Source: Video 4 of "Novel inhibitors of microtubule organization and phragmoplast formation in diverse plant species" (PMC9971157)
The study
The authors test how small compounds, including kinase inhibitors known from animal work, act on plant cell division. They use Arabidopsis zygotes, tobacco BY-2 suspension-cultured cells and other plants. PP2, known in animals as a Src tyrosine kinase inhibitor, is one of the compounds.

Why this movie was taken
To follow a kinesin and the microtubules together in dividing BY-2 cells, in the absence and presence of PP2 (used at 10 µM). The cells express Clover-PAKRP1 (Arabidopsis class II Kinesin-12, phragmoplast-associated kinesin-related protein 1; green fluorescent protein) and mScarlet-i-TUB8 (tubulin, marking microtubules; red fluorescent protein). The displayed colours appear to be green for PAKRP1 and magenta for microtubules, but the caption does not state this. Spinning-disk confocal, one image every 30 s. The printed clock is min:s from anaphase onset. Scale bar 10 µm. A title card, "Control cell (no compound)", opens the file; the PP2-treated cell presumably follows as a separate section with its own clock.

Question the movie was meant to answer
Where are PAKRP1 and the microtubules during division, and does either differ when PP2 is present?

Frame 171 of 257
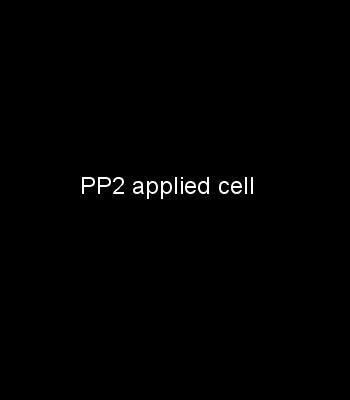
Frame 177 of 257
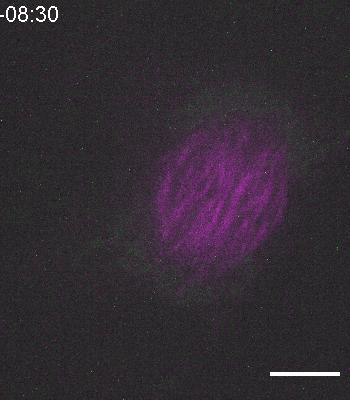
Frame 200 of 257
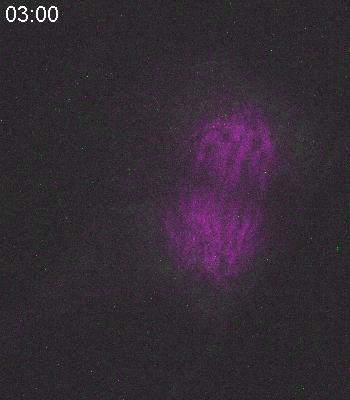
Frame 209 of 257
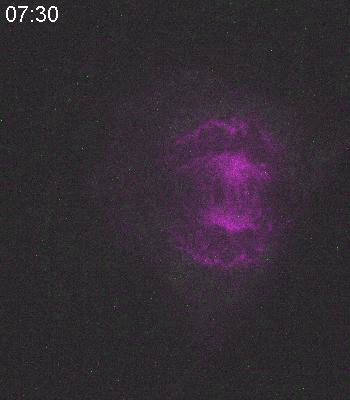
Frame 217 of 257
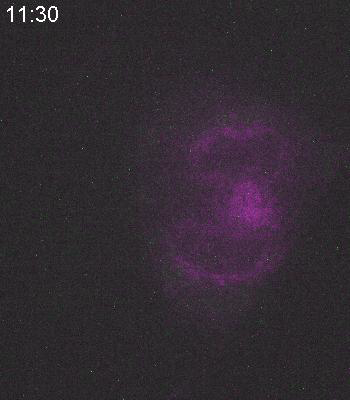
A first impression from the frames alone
The PP2 midzone loses bridging microtubules before the time the control's kinesin first loads. Seen: at 2:00 TUB8 bundles run almost pole to pole. By 3:00 a dimmer gap divides the array, and from 5:30 to 7:30 two dense bands stay about 8 µm apart with only faint bundles between. In the control, bundles still span the middle at 2:00, and PAKRP1 leaves its first trace only at 4:30-5:00. Inference: the PP2 defect starts earlier than control kinesin loading, so interzonal bundling or overlap may fail first and missing PAKRP1 may be a consequence. The notes left this order open. Optical section and one cell per condition limit the claim.

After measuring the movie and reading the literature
Drug-treated plant spindle opens a deep middle gap
In one PP2-treated tobacco cell the microtubules between the two separating halves thin out much more than in the untreated cell and stay thin for minutes, but once the two clocks are lined up this starts too close to the kinesin's normal arrival to show which fault comes first.

The order claim cannot be decided here. It rests on one PP2 cell, has no overlap marker or z-stack, and the one test I could run, lining up the clocks, weakens it.

When a plant cell leaves anaphase, the microtubules between the separating chromosomes are rebuilt into the phragmoplast, and class II kinesin-12 gathers on its midline. The first reader saw the PP2 cell lose its middle microtubules before the control's kinesin appears.

The loss is real in that cell (1 of 1 testable PP2 cells; 0 of 2 BY-2 controls as deep). Midzone tubulin falls from 0.83 of the half-spindle level at 2:00 to 0.52 at 3:00 and about 0.4 from 4:30 to 6:30, with dense bands about 9 µm apart and faint bundles between. Width-integrated and brightest-bundle measures agree, and sharpness and total signal hold, so waist narrowing, defocus or bleaching do not explain it alone.

Several measurements count against the reading. The V4 control also thins, to 0.65 at 3:30, then refills from 4:00, with a PAKRP1 line secure by 5:00. By spindle elongation the PP2 cell runs about 0.9 min ahead of its printed clock; shifted by 1 min, it matches the control until 3:30 and departs only at 4:00, 0.5-1 min before visible kinesin. Visibility of a dim fusion is not arrival. In the V5 control, densification and PAKRP1L begin almost together at 4:00. The V4 PP2 spindle was longer before anaphase. Of four other PP2 cells none clearly repeats the gap: V5 is tilted, V6 is only compatible, and V7 and moss keep interzonal fibres.

The paper marks this gap in Fig 3C at 2:30 and the control's at 5:00, and says the gap was detected without kinesin. It does not measure the gap or discuss order in what I read. It proposes kinesin-12 phosphorylation as the primary route, allowing other targets; the phosphomimic kinesin did not rescue.

Known work makes the reader's order plausible. MAP65-3 reaches the overlap before PAKRP1 and is needed to keep it there. The nearest paper finds that loss of TIO kinase leaves phragmoplast initials that collapse into amorphous tubulin, likens this to PP2, and infers targets beyond class II kinesin-12.

Seen: a deeper, wider, longer-lasting gap in one PP2 cell. Inferred: failure of the spindle-to-phragmoplast transition, which the paper already claims. Untested: which step fails first. What is new is a measured detail of a known phenotype.

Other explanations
1) Kinesin-12 loss is the cause, acting before it is visible (the paper's proposal). For: Clover-PAKRP1 is dim, control signal at 4:30 is near threshold, endogenous tobacco kinesin-12 is unlabelled, realigned departure at 4:00 is close to loading; Kin12A/B stabilise interdigitating microtubules. Against: PAKRP1(Asp) did not rescue, which the authors note may be a failed mimic. 0.4.
2) Normal anaphase thinning seen with a misaligned time zero. For: explains the early start. Against: no shift of 0-2 min reproduces the PP2 depth. As full explanation 0.1; for the timing part 0.5.
3) Optical section or spindle bending misses a narrowed waist. For: halves laterally displaced, single plane, V5 PP2 tilts. Against: crossing bundles are in focus at 3:30-4:30; width-integrated and brightest-bundle measures agree. 0.15; some contribution likely.
4) Cell-to-cell variation: this PP2 spindle was longer before anaphase (about 19.5 vs 16 µm), so overlap may be stretched thinner. Not excluded, 0.2, overlaps with others.
5) Bleaching or toxicity: total tubulin stable through the gap. 0.05.

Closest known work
PMC9971157 (opened): same cell; gap and missing kinesin marked; no measurement or order.
Nearest outside paper, PMC13323771 (opened, passages): EMBO J 2026; tio knockout in Arabidopsis roots, 20 of 45 divisions fail to form a phragmoplast, initials retained then amorphous tubulin; calls PP2 strikingly similar and infers targets beyond class II kinesin-12 at the initials stage. Same general inference; genetic, and no interzonal time course in the passages read.
PMC6747500 (opened, passages): review; MAP65-3 arrives before PAKRP1/PAKRP1L and is needed for PAKRP1 retention; ple-2 gives wider midzones. No PP2.
PMC11074315 (opened, passages): alpha-Aurora mutant, misplaced MAP65-3, wider late-phragmoplast midzones; later stage, phragmoplast still forms.
Seen only in search: PMC9643714, PMC6421500. Ho 2011, Lee 2007, Kosetsu 2013 known only through citations.
Left as new: only the measured depth, width and duration of the gap in one PP2 cell against its control.

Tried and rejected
Tests the order claim needs and that cannot be run here: z-stacks at short intervals in many cells; a MAP65 or EB1 overlap marker with PP2; kinesin-12 loss without PP2; chromosome-based anaphase onset in V4. The runnable test, realignment by elongation, came out largely against the order claim.
Rejected: global defocus, bleaching and simple waist narrowing as whole cause; a pure clock shift as whole cause; using V5 PP2 as refutation (tilted); V5-V7 as confirmation; the claim that the control does not thin (it dips to 0.65 at 3:30).

